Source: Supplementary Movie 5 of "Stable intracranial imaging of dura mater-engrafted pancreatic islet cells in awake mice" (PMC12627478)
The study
The authors transplant isolated pancreatic islets onto the dura mater (outermost brain membrane) of mice and image them through a glass cranial window, with the head fixed and the body free to move in an air-floating cage. They use this to study islet blood flow and beta-cell calcium with and without anesthesia.

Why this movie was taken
It is the awake recording in a set of three; the other two are under Hypnorm and under isoflurane. The donor islet comes from Ins1Cre:GCaMP3 mice, so only insulin-producing beta-cells carry the calcium sensor GCaMP3 (grey, brighter when cytosolic calcium rises); the recipient is a C57BL/6J mouse. Single panel, one confocal plane, 1 frame per second, shown at 10 frames per second. A title card comes first; the clock is hh:mm:ss and reads 00:11:04 in the last frame. Scale bar 50 µm. The lower part of that last frame is black with a straight edge, possibly an incomplete scan. No glucose injection is mentioned for this movie.

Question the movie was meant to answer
How does calcium in individual beta-cells of the graft behave over time in an awake mouse, and how do the cells compare with one another?

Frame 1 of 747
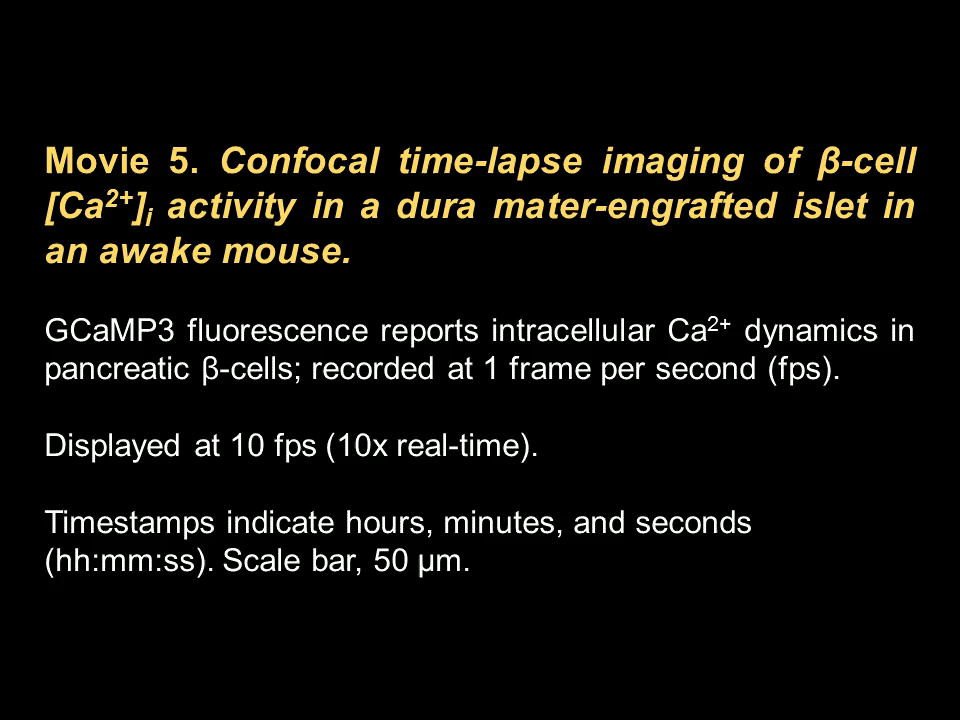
The system is a pancreatic islet living as a graft on the dura mater, where, in established grafts, host vessels typically supply it with blood and so with glucose, hormones and any circulating drug. Its beta-cells normally take up glucose and metabolise it; the rising ATP/ADP ratio closes KATP channels, the membrane depolarises, voltage-gated calcium channels open, and the calcium that enters triggers insulin exocytosis. Gap junctions of connexin 36 electrically couple neighbouring beta-cells, so in isolated islets at stimulatory glucose calcium often rises in waves or near-synchronous oscillations, while at low glucose cells are mostly quiet or fire individually. Autonomic transmitters, paracrine signals and blood flow can shift this behaviour, and anesthetics can disturb several of these inputs, which is why an awake recording matters. Only beta-cells carry GCaMP3, so alpha-cells, delta-cells and endothelium will be dark, and brightness will depend on sensor level and focal depth as well as calcium. One frame per second can resolve slow oscillations and multi-second transients, but not single action potentials.

The state of the graft cannot be read yet: this frame is only the title card, with no cells shown. Whether its beta-cells are silent, independently active or coordinated remains open.

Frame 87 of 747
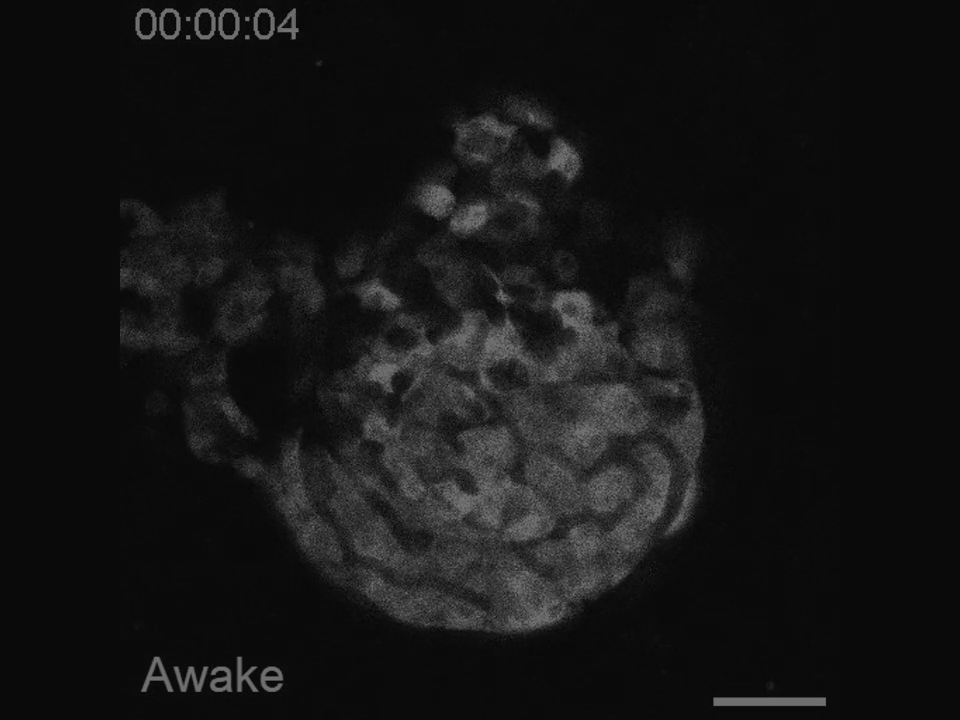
The graft is a compact, beta-cell-rich islet about 200 µm across its long axis, and most of its beta-cells share a fairly even GCaMP3 signal at 4 s. The movie is still fading in from the title card (the printed labels are grey too), so the dimness of this frame says nothing about calcium; the cells could be resting or active. Winding unlabelled channels, roughly 6-9 µm wide, run between the beta-cell cords and curve along the rounded edge. They are probably capillaries, which would bring host glucose within a cell or two of most beta-cells, but no flow is visible. Larger dark gaps in the looser region could be vessels, non-beta endocrine cells or stroma.

A few beta-cells in that looser region and the small lobe beyond it are clearly brighter. One is a ring around a dark centre, as expected when GCaMP3 stays out of the nucleus. Others are filled throughout, so they may hold high calcium, or they may be overexpressing or stressed cells with sensor in the nucleus. Active cells should brighten and dim over seconds, whereas the latter would stay steadily bright.

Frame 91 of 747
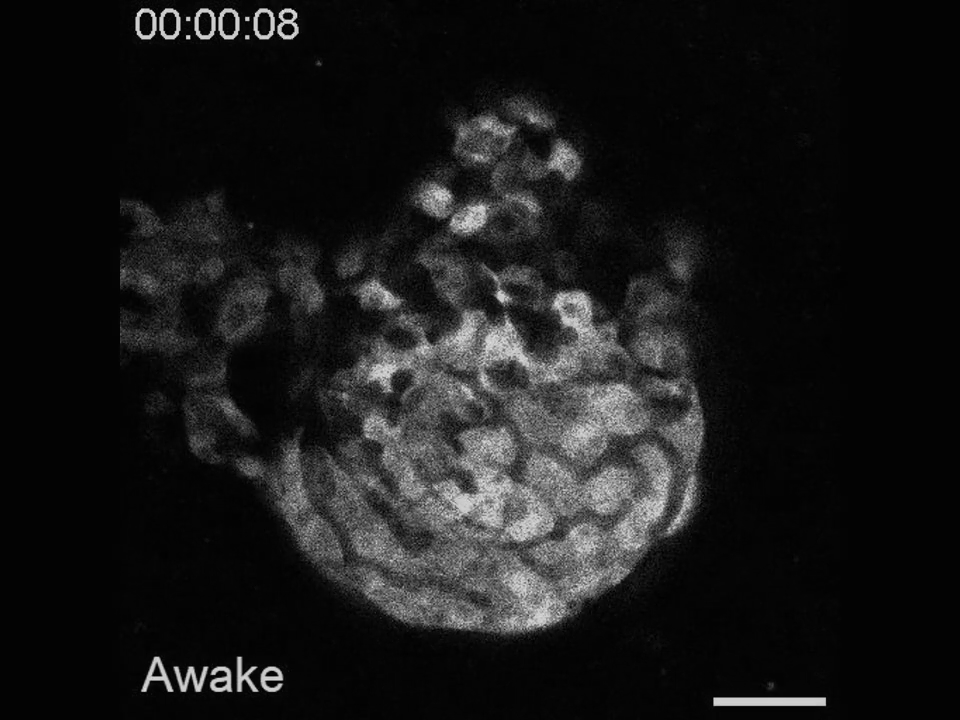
The graft's main islet holds a steady calcium signal between 4 and 8 s, with no islet-wide rise. Its beta-cells all seem to brighten together, but the printed clock and scale bar brighten with them because the video is fading in from the title card; once that fade is allowed for, GCaMP3 in the main islet changes by only a few percent. Whether this steady level is a resting or an active one cannot be told without a later change for comparison.

Beta-cells do differ from their neighbours: several in the cords and deeper core stand out next to dimmer ones, which could reflect unequal calcium, sensor level or depth. In the looser region, a small ring-shaped cell dims while a larger ring nearby stays about the same, so the fade alone cannot explain it. The small cell may be losing calcium, but a slight focal shift in this awake animal could do the same. The filled bright cells in the small lobe stay bright, though four seconds is too short to call them inactive.

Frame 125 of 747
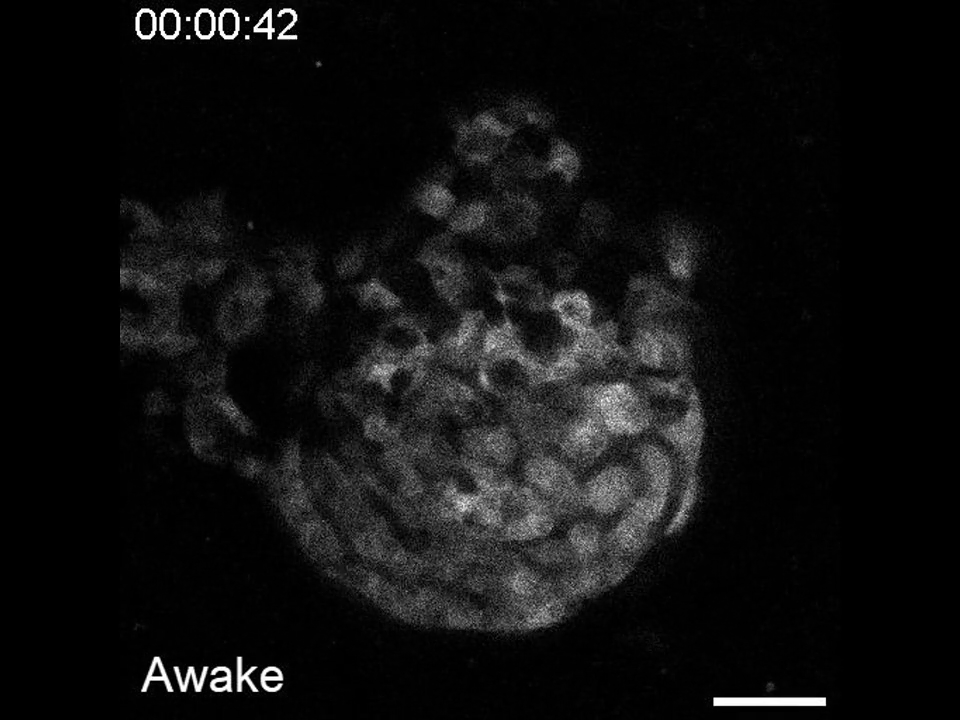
The graft's beta-cells leave a shared high-calcium phase. Main-islet GCaMP3 sags slightly until about 30 s, then falls steeply and is halfway down by 38 s, while the clock and scale bar stay bright, so this is not a video fade. Cell and capillary outlines hold their positions, arguing against a focal shift. The likely cause is coupled repolarisation: KATP and other potassium channels open, calcium entry stops, and pumps clear the cytosol.

The fall sweeps across the islet. Cords on the flank facing the side cluster are halfway down at about 35 s and those on the far flank at about 42 s, roughly 20 µm/s, and cells just outside the far flank hold out longest. Partial coupling with phase delays would produce this; bleaching would not. The satellites switch off before the islet, the small lobe at about 27 s and the side cluster at about 32 s. In the lobe, two adjacent filled cells brighten until about 18 s; one then collapses by 30 s, and its neighbour follows some 6 s later. The filled cells are therefore active, not inertly bright.

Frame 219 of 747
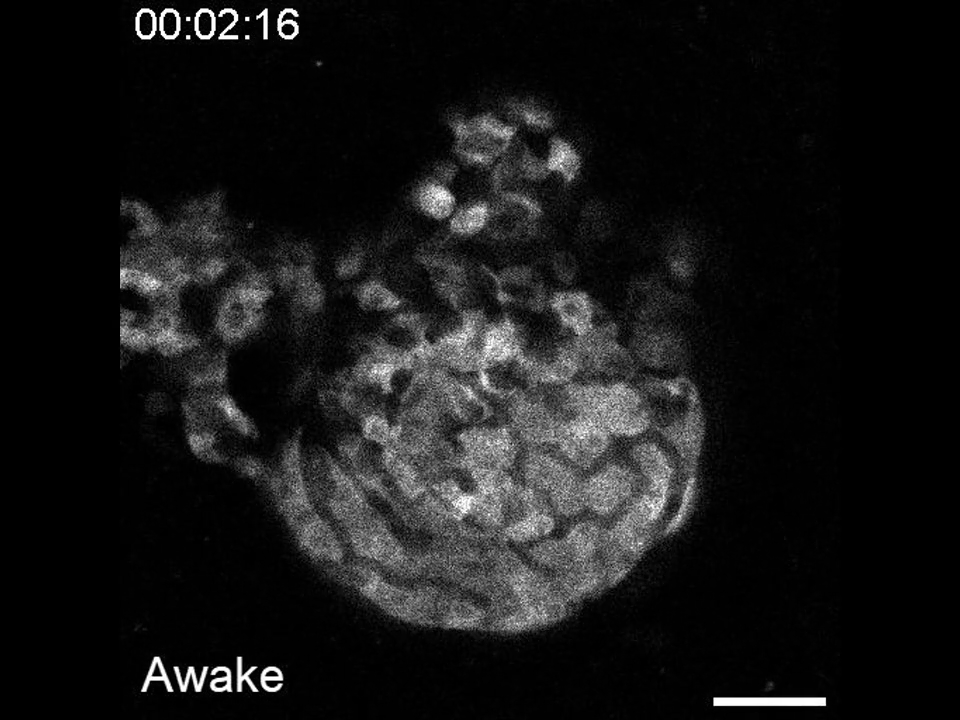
The islet completes a quiet phase and re-enters a high-calcium phase, which supports a slow oscillation and rules out bleaching. GCaMP3 in the main islet keeps falling slowly until about 75-80 s and stays low until 114 s. Then nearly all cords begin to rise together within about 2 s, with no clear starting point, and climb gradually, passing half-height near 131 s. This ramp is slower than the steep part of the previous shutdown, so calcium entry probably builds as cells burst more intensely. In isolated islets, slow metabolic cycles rhythmically close KATP channels; that is probably happening here, though one return does not establish a period.

The side cluster starts at about 83 s, some 35 s before the islet. As it ignites, at 86 s, nearly the whole quiet main islet flickers up by about 7% in a single sampled frame and the small lobe brightens for several seconds, which would fit weak electrical coupling or a shared nerve input. The small lobe then rises with the islet from about 116 s. A single cell beside the side cluster is active from about 57 to 104 s, on its own schedule, and cells outside the far flank rise late.

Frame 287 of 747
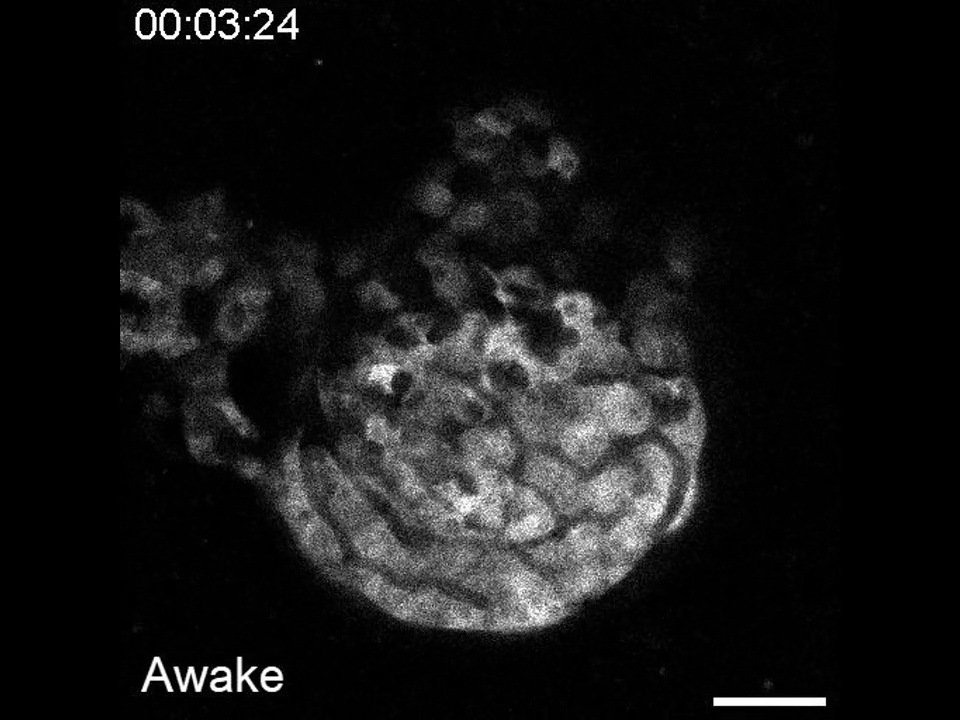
The main islet holds a long shared high-calcium phase while its satellite groups finish theirs: GCaMP3 stays high across its cords to about 204 s, and junctional cells toward the small lobe climb further until about 165-190 s. Its beta-cells are probably held depolarised, with KATP channels largely closed and calcium entry balancing extrusion; any electrical bursting within this plateau is too fast to see.

The side cluster is halfway down by 158 s and quiet by about 171 s, then fires a weaker second burst from about 194 s while the islet is still high. This is too small and too soon to be its next full cycle; it may be driven by current reaching it from the active islet. The small lobe stays active until about 182 s, then falls sharply by 194 s; one of its filled cells starts dimming before its neighbour. Because the groups switch off separately while the islet stays bright, a common drop in glucose cannot be the whole cause, and local pacing with weak coupling fits better. A slight focal change may contribute to altered outlines in the core at 204 s.

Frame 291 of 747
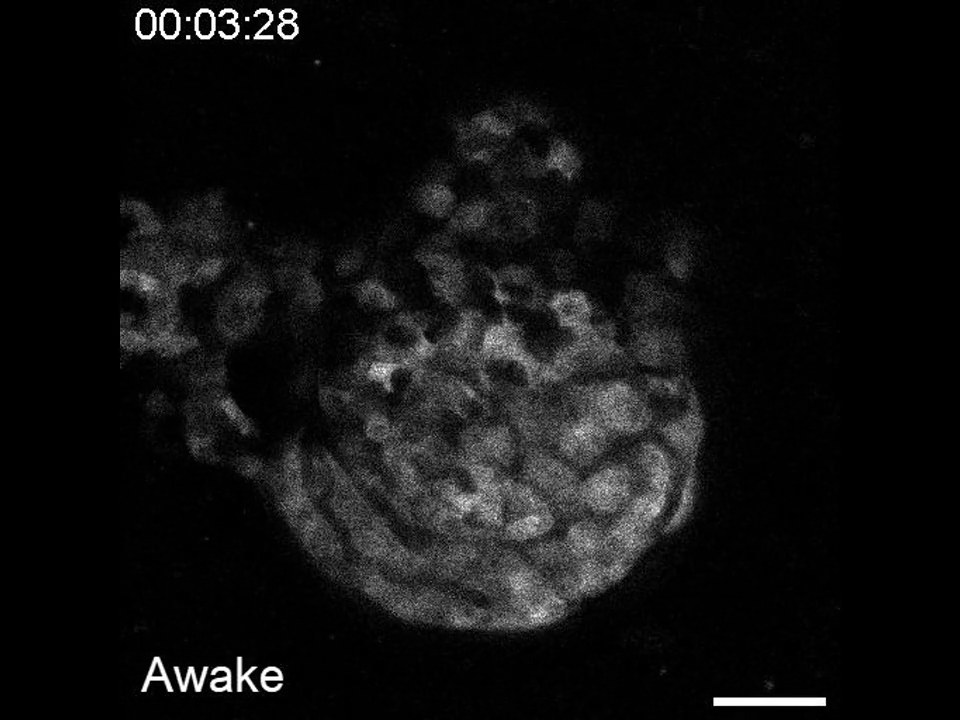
The main islet is leaving its long high-calcium phase. GCaMP3 signal falls across nearly all its cords between 204 and 208 s while capillary outlines stay in place and most small-lobe cells barely change, so a loss of light or focus is unlikely to explain it. The beta-cells are probably repolarising together as potassium channels reopen and pumps overtake calcium entry. The cords nearer the side cluster are again ahead of the far flank, but only by about 1 s this time against some 7 s in the previous shutdown. That is shorter than the interval between these frames, so the off-switch crosses the coupled network almost at once, and one such pass cannot identify a pacemaker.

The islet was halfway down at about 38 s in the previous shutdown, so its cycle is roughly 170 s, in the range of slow oscillations reported in islets in living mice (PMC8289414). The side cluster's brief second burst collapses at about the same moment as the islet, as expected if the islet's activity was sustaining it through weak coupling, though shared input would look the same.

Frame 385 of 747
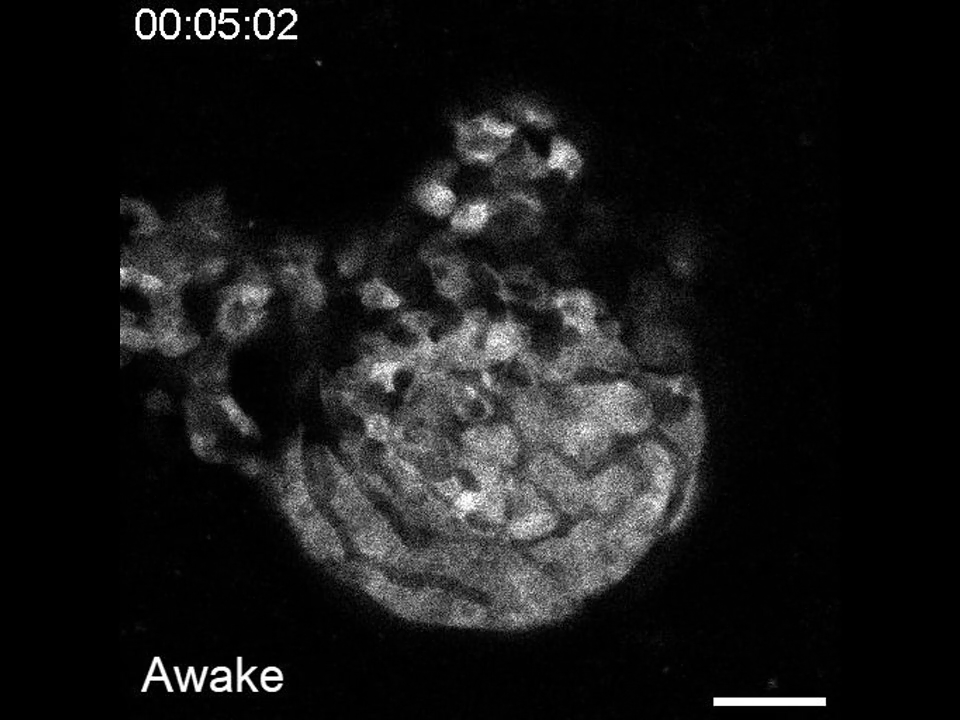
The islet completes a second quiet phase and fires again, so its slow oscillation now looks regular. GCaMP3 in the main islet drifts down until about 250 s, stays low to 274 s, then climbs, passing half-height near 292 s and nearing its plateau at 302 s, about 161 s after its previous rise.

The order of activation also repeats: the side cluster starts at about 243 s while the islet is silent, again some 35 s ahead, the small lobe follows from about 264 s, and the side cluster is dimming as the islet reaches its plateau. The side cluster's rises are about 160 s apart as well. At 268 s, just after the lobe starts, nearly all of the quiet main islet again flickers up by about 9% in a single sampled frame and relapses, as if it were briefly excited before it could sustain activity. The groups probably share a rhythm with fixed lags, through weak coupling or common neural or blood-borne input.

Within the islet, all cords begin together; relative to their own range, the flank facing the side cluster and the far flank reach half-height within 2 s of each other, so neither clearly leads. One core cell stays brighter than its neighbours in the quiet phase, although it too dims more than twofold.

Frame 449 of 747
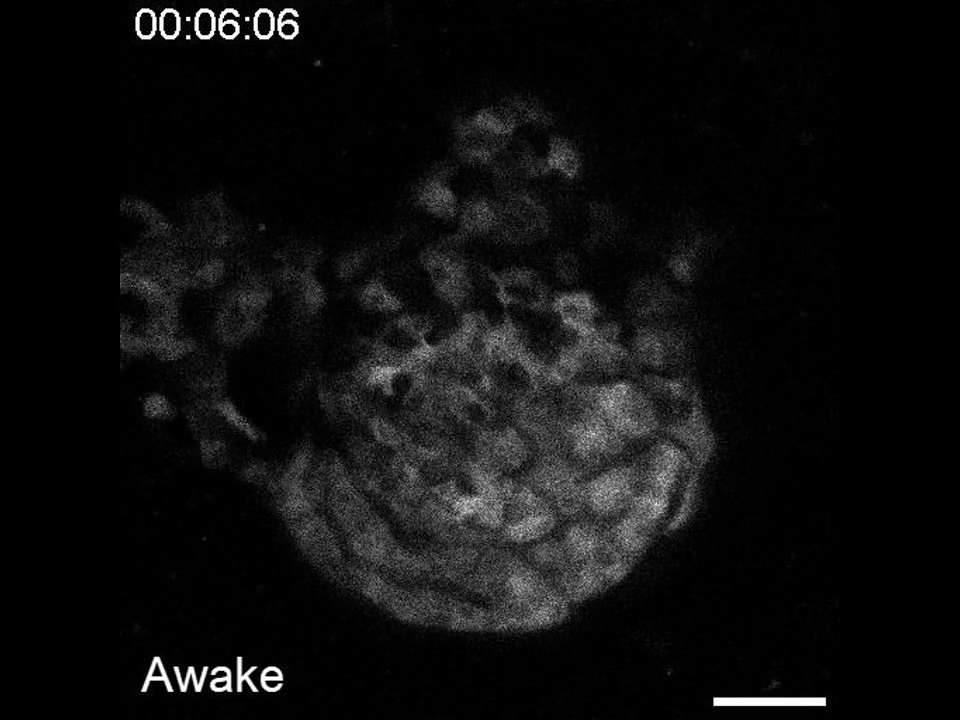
The main islet finishes a third high-calcium phase and is repolarising. GCaMP3 stays high across its cords from 302 to about 356 s and is halfway down near 364 s. This termination comes about 156 s after the previous one, against 170 s before, so the rhythm is regular but not fixed. The core and cords nearer the side cluster again drop 3-4 s before the far flank, suggesting lasting differences in how long coupled cells stay depolarised. A small focal shift at 366 s may add to the drop.

The side cluster's main burst is halfway down by about 312 s, but it fires again, more weakly, from about 330 to 357 s and stops just before the islet does, like the brief burst it gave late in the previous plateau. The small lobe dips near 316 s and switches off around 334 s, its two filled cells within about 2 s of each other. Cells just outside the far flank climb late, to a peak around 345-350 s, then fall with the islet, so they look like a lagging group in the same rhythm. The single cell beside the side cluster is active from about 309 to 366 s, having stayed silent through the previous islet phase. The bright core cell dims with the islet, so its signal does follow calcium.

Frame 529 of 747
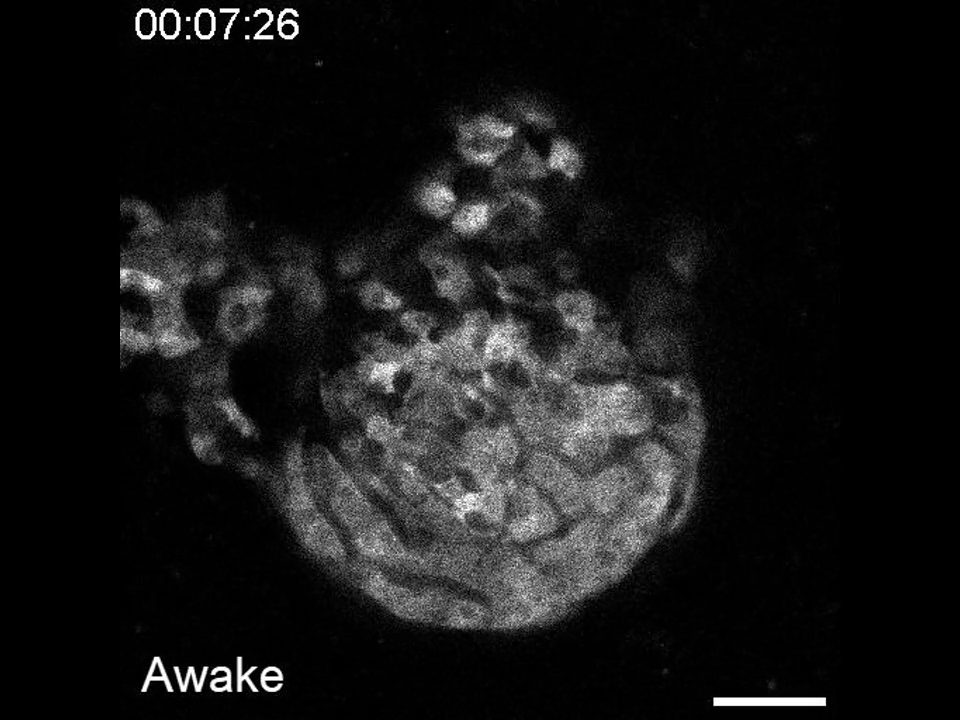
The main islet completes a third quiet phase and starts a fourth shared calcium rise. GCaMP3 falls until about 394 s, stays low across its cords through 418 s, then climbs from about 420 s, passes half-height near 438 s and is high by 446 s. This rise comes roughly 145 s after the last one, compared with about 161 s before, so the oscillation is probably speeding up modestly. A small change in glucose or in neural input could retune the beta-cells' metabolic cycle, but neither is measured here.

The side cluster again leads, by about 31 s. Its beta-cells begin brightening by 392-394 s and are strongly active at 406-418 s while the islet is silent. As they ignite, the small lobe brightens weakly for a few seconds around 396 s and falls back; the main islet shows no such flicker this time. The lobe then starts for good with the islet at about 420 s but reaches half-height some 10 s sooner. These brief joint events fit weak coupling, or a shared input, between groups with different thresholds.

The bright core cell stays above its neighbours even in the quiet phase, probably because it has more sensor.

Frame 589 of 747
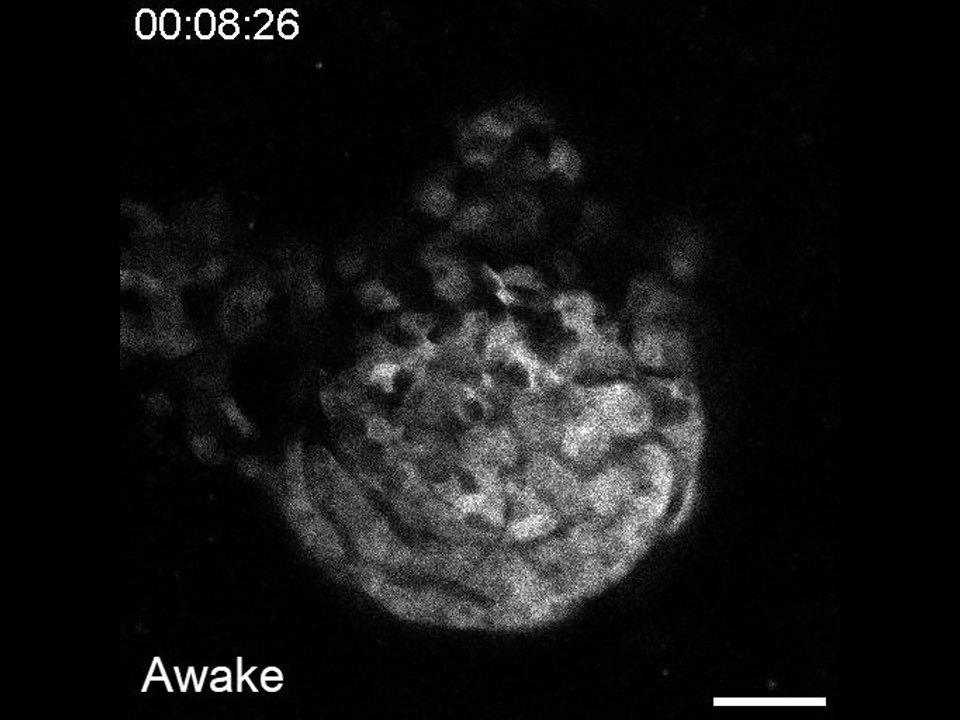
The main islet sustains its fourth high-calcium phase and is just beginning to leave it. GCaMP3 stays high across its cords from 446 to about 502 s, so its coupled beta-cells are probably held depolarised, then weakens by 506 s. The cords nearer the side cluster are dimming first again, with the core just behind, while the far flank stays bright. That repeated pattern suggests KATP and other potassium channels reopen earlier in some regions, perhaps because their metabolism differs.

The satellites switch off before the islet. The side cluster fades steadily and is dim by 476 s, without the weak late burst it gave in the two preceding islet plateaus; the small lobe holds until about 486 s, then falls steeply. They are halfway down about 145 and 157 s after their previous falls, so they keep pace with the islet.

Cells just outside the far flank brighten from about 464 s and are clearest at 506 s, again late in the islet's plateau and lagging it within the same rhythm. A thin junctional cell also stays fairly bright as its rounder neighbours dim.

